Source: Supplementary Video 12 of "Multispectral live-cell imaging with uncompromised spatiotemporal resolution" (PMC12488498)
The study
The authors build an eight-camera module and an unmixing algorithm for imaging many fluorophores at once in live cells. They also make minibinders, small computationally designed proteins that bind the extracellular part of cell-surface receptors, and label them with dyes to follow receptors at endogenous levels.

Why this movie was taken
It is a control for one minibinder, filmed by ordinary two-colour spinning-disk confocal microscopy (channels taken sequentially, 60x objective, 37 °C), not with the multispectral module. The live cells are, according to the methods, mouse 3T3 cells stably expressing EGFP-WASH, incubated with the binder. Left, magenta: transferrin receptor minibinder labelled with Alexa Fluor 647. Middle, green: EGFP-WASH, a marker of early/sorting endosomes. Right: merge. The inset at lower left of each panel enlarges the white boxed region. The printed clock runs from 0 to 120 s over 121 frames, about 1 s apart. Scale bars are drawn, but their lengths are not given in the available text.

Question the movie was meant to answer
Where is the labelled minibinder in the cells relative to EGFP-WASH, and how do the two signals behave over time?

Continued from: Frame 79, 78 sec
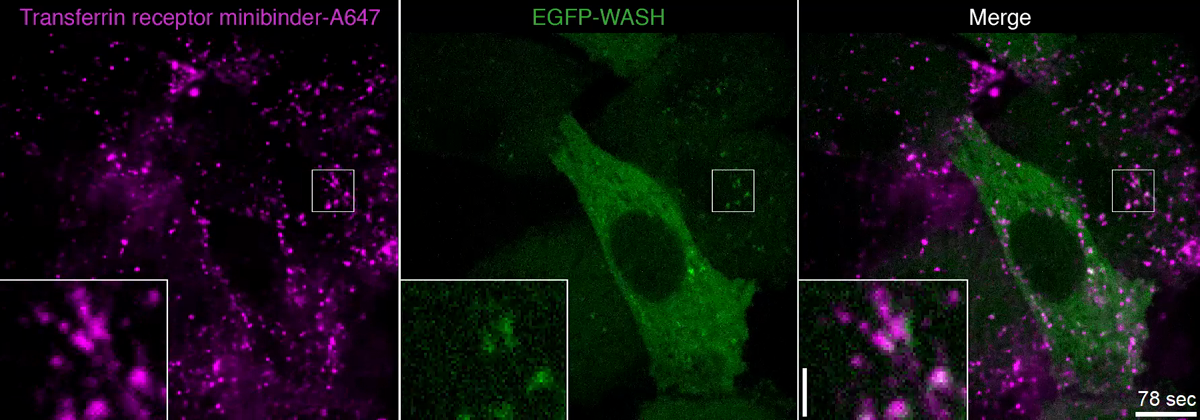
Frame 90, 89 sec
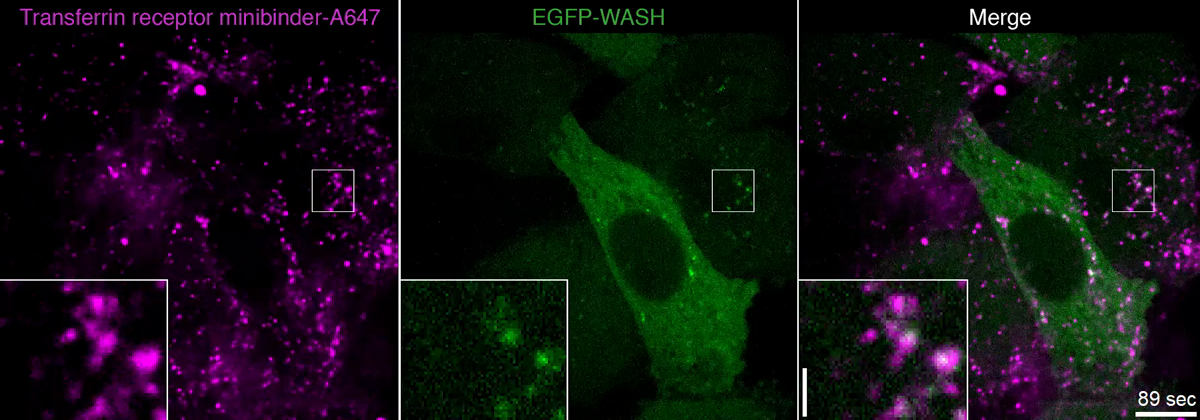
The central endosomes of the enlarged region pack into one column, lengthen together and then come apart, so the separation seen at 74–76 s was again not a lasting division. The binder-filled lobes bunch together by 80 s and form a dense body capped by a smaller one at 82 s. They become a rod by 84–85 s, and by 89 s have opened into upper fragments and a lower body with only faint binder between them. Tethered endosomes being pulled into line fits, as does brief fusion followed by division; the images cannot distinguish them.

WASH follows these shape changes: an oblique patch at 80 s lengthens along the rod at 84 s, broadens by 87 s, and at 89 s is a bright compact spot on the lower body, with a much weaker but detectable patch on the upper fragments. This strengthens the case for shared endosomes and suggests that the WASH is shared out unequally here. The right-hand endosome keeps both signals throughout. A faint strand to the left at 84–85 s is a spot by 89 s, perhaps a tubule that retracted or broke.

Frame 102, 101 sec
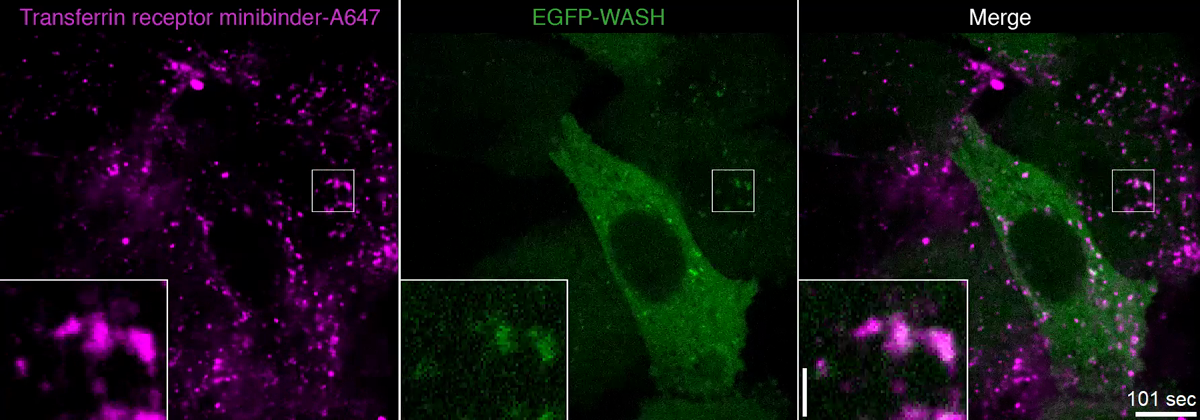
The endosomes of the enlarged region keep parting and reconnecting, then two of the larger ones draw toward each other. The central endosome's lower body is clear of the upper group at 91 s, linked to it again at 93 s, apart at 95 s and joined in one column by 97–99 s. Tethered endosomes would behave this way, as would repeated tubule contact. Within the next two seconds the separate upper spot disappears, the central body becomes compact, and the right-hand endosome stretches obliquely toward it, leaving a faint bridge of binder. The upper spot's WASH runs down into the central body at 100 s before the patch becomes compact at 101 s, so the upper part was probably drawn in rather than lost from focus; fusion is not shown.

WASH follows the main bodies, and the upper group carries its own patch, clearer from 91–92 s than at 89 s, so the unequal partitioning I suggested was either temporary or partly noise. By 101 s, two WASH patches cover the central and right-hand endosomes, with little on the neighbouring left spot. Separate patches again favour docking over complete mixing, and both signals rearranging together further supports shared endosomes.

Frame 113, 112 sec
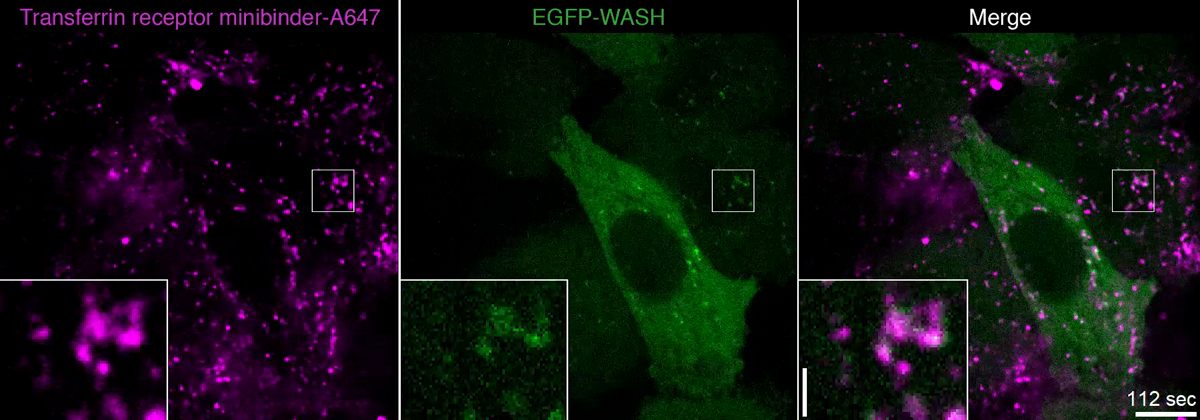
The central and right-hand endosomes of the enlarged region complete their approach and become linked, and the left-hand body joins the chain with a WASH patch of its own. By 105–106 s a small binder body fills the gap between the larger two, making a zigzag chain with the left-hand body, which has moved up against the central one. That link thins by 108 s as the right-hand endosome sends out an upward arm. By 112 s the arm bends over to the central endosome, closing an arch around a binder-poor gap. A receptor-rich tubule joining the two would look like this, as would small vesicles lined up between them.

WASH lies in left, central and right-hand patches through 110 s. At 112 s a weak curved band links the central and right-hand ones, crossing below the top of the arch, where little WASH is detectable. If real, this makes my argument for strictly separate WASH domains less firm, though one noisy frame does not show fusion. The left-hand body keeps its WASH as it drops below the central endosome by 112 s, which marks it as another sorting endosome. A compact spot near it has no detectable WASH at any time from 104 to 112 s, although it is bright with binder; it may be a carrier or a different kind of endosome.

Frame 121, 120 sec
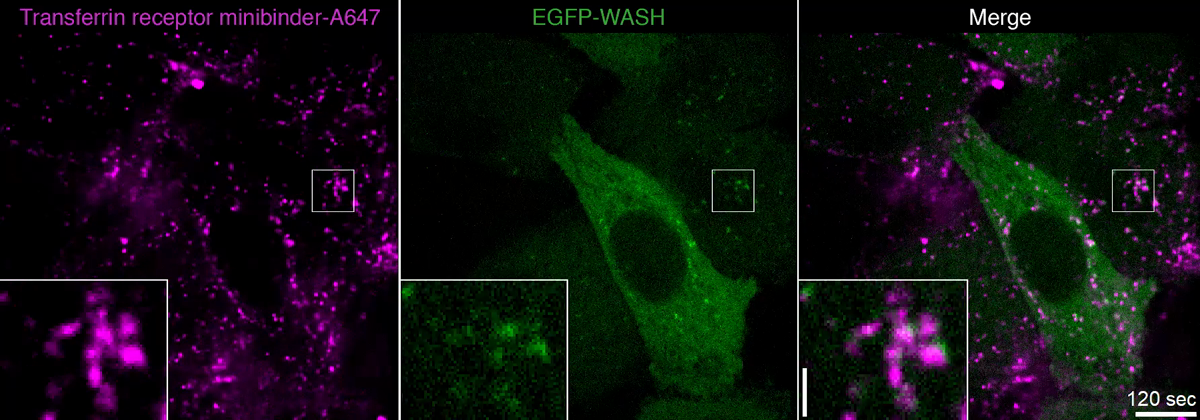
The linked endosomes of the enlarged region separate and regroup once more, so the arch at 112 s was a passing contact or tubule, not lasting fusion. Binder no longer closes the arch at 113 s, but the central and right-hand endosomes crowd together again by 116–117 s. A faint rod above them at 116 s becomes a compact spot at 117 s and lies nearer the cluster by 119 s. By 120 s the central bodies and the spot below them line up as a beaded column, as a tubule or vesicles sharing a track might, with the right-hand pair beside it.

The curved WASH band is still visible at 113–115 s, so it was not one noisy frame. It resolves into patches by 117 s, while the outlying spots stay WASH-poor. Two minutes of joint rearrangement support receptor-bound binder entering WASH-bearing endosomes and other, perhaps recycling, compartments, although this movie alone cannot prove receptor specificity.

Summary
Transferrin receptor cycles between the cell surface and early endosomes, where WASH activates Arp2/3 on the cytosolic face, building actin that helps sort receptors for recycling. Binder held by the receptor should lie inside these endosomes, across the membrane from WASH. At 0 s binder already fills many puncta, so the movie shows trafficking after probable uptake, not uptake itself. EGFP-WASH marks some of these puncta, including bright ones beside the central cell's nucleus. The diffuse binder haze fades over two minutes while bright puncta persist; bleaching or clearance from the surface could each explain that.

In the enlarged region of a dimly expressing neighbour, endosomes repeatedly touch, align, stretch and separate within seconds. They form a row at 18 s, crowd together by 48 s, open by 54 s and regroup by 59 s. Strands resembling receptor-rich tubules appear at 18–20, 65–66 and 69–71 s. Separations at 9–10 and 74–76 s reverse, as does the arch at 112 s, so tethering or brief contact fits better than completed fission or fusion. WASH generally rearranges with the larger bodies through 120 s.

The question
The movie answers this partly: clearly for overlap, less so for the full route. Binder overlaps WASH on perinuclear puncta of the central cell throughout and on the larger endosomes of the enlarged region. Within the boxed area the two images correlate at about 0.74, against none when one is rotated by half a turn. The match falls to about 0.55 when they are compared 5 s apart and 0.25 at 40 s, so WASH follows the binder's current arrangement and chance overlap is unlikely. Shared movement is plainest at 25–28, 55–59 and 84–89 s. The box is a favourable area: over the dim neighbours only about a fifth of binder puncta stand out in WASH, against 5% expected by chance. The rest could be recycling carriers, other endosomes or surface clusters, or weak EGFP may hide WASH. Because channels were taken sequentially, small offsets on moving endosomes are uninformative. Receptor specificity and membrane sidedness are not tested here.

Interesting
First, endosomes repeatedly part and rejoin (74–78, 91–99 s). They may be tethered, joined by tubules too thin to resolve, or meeting briefly to pass cargo; in worm intestine, tethered vesicles exchange cargo with sorting endosomes by such kiss-and-run contacts [PMC9359993]. I am confident of the regrouping, but not of its cause. Faster super-resolution imaging, photoactivation of a luminal marker to test content exchange, and microtubule or dynein disruption would separate these ideas.

Second, binder-rich bodies sometimes part with very unequal WASH (15–17, 25–28 s), and one compact binder spot stays without detectable WASH for about 15 s (104–119 s). WASH domains might stay on sorting endosomes while receptor leaves in WASH-poor carriers. Other separations leave WASH on both parts (74–77 s), and the spot that leaves at 55–59 s takes WASH with it, so this is not a rule. WASH on endosomes in 3T3 cells also exchanges with the cytosol, recovering about 60% within a minute of bleaching [PMC3380866], so a patch could change without membrane leaving. My confidence is low to moderate. Brighter endogenously tagged WASH, imaged simultaneously with binder and Rab4 or Rab11, would test it; WASH depletion would show whether departure needs it.

Third, WASH sometimes keeps separate patches on crowded endosomes (36, 48 s), then forms a weak band joining neighbours (112–115 s). In 3T3 cells, branched actin keeps WASH domains on enlarged endosomes apart, and they coalesce when actin is depolymerised [PMC3380866]. Loss of local actin could therefore let domains merge during contact, though crowded endosomes below the resolution limit would look similar. My confidence is low. Imaging actin with WASH during such contacts, with and without Arp2/3 inhibition, would test this.

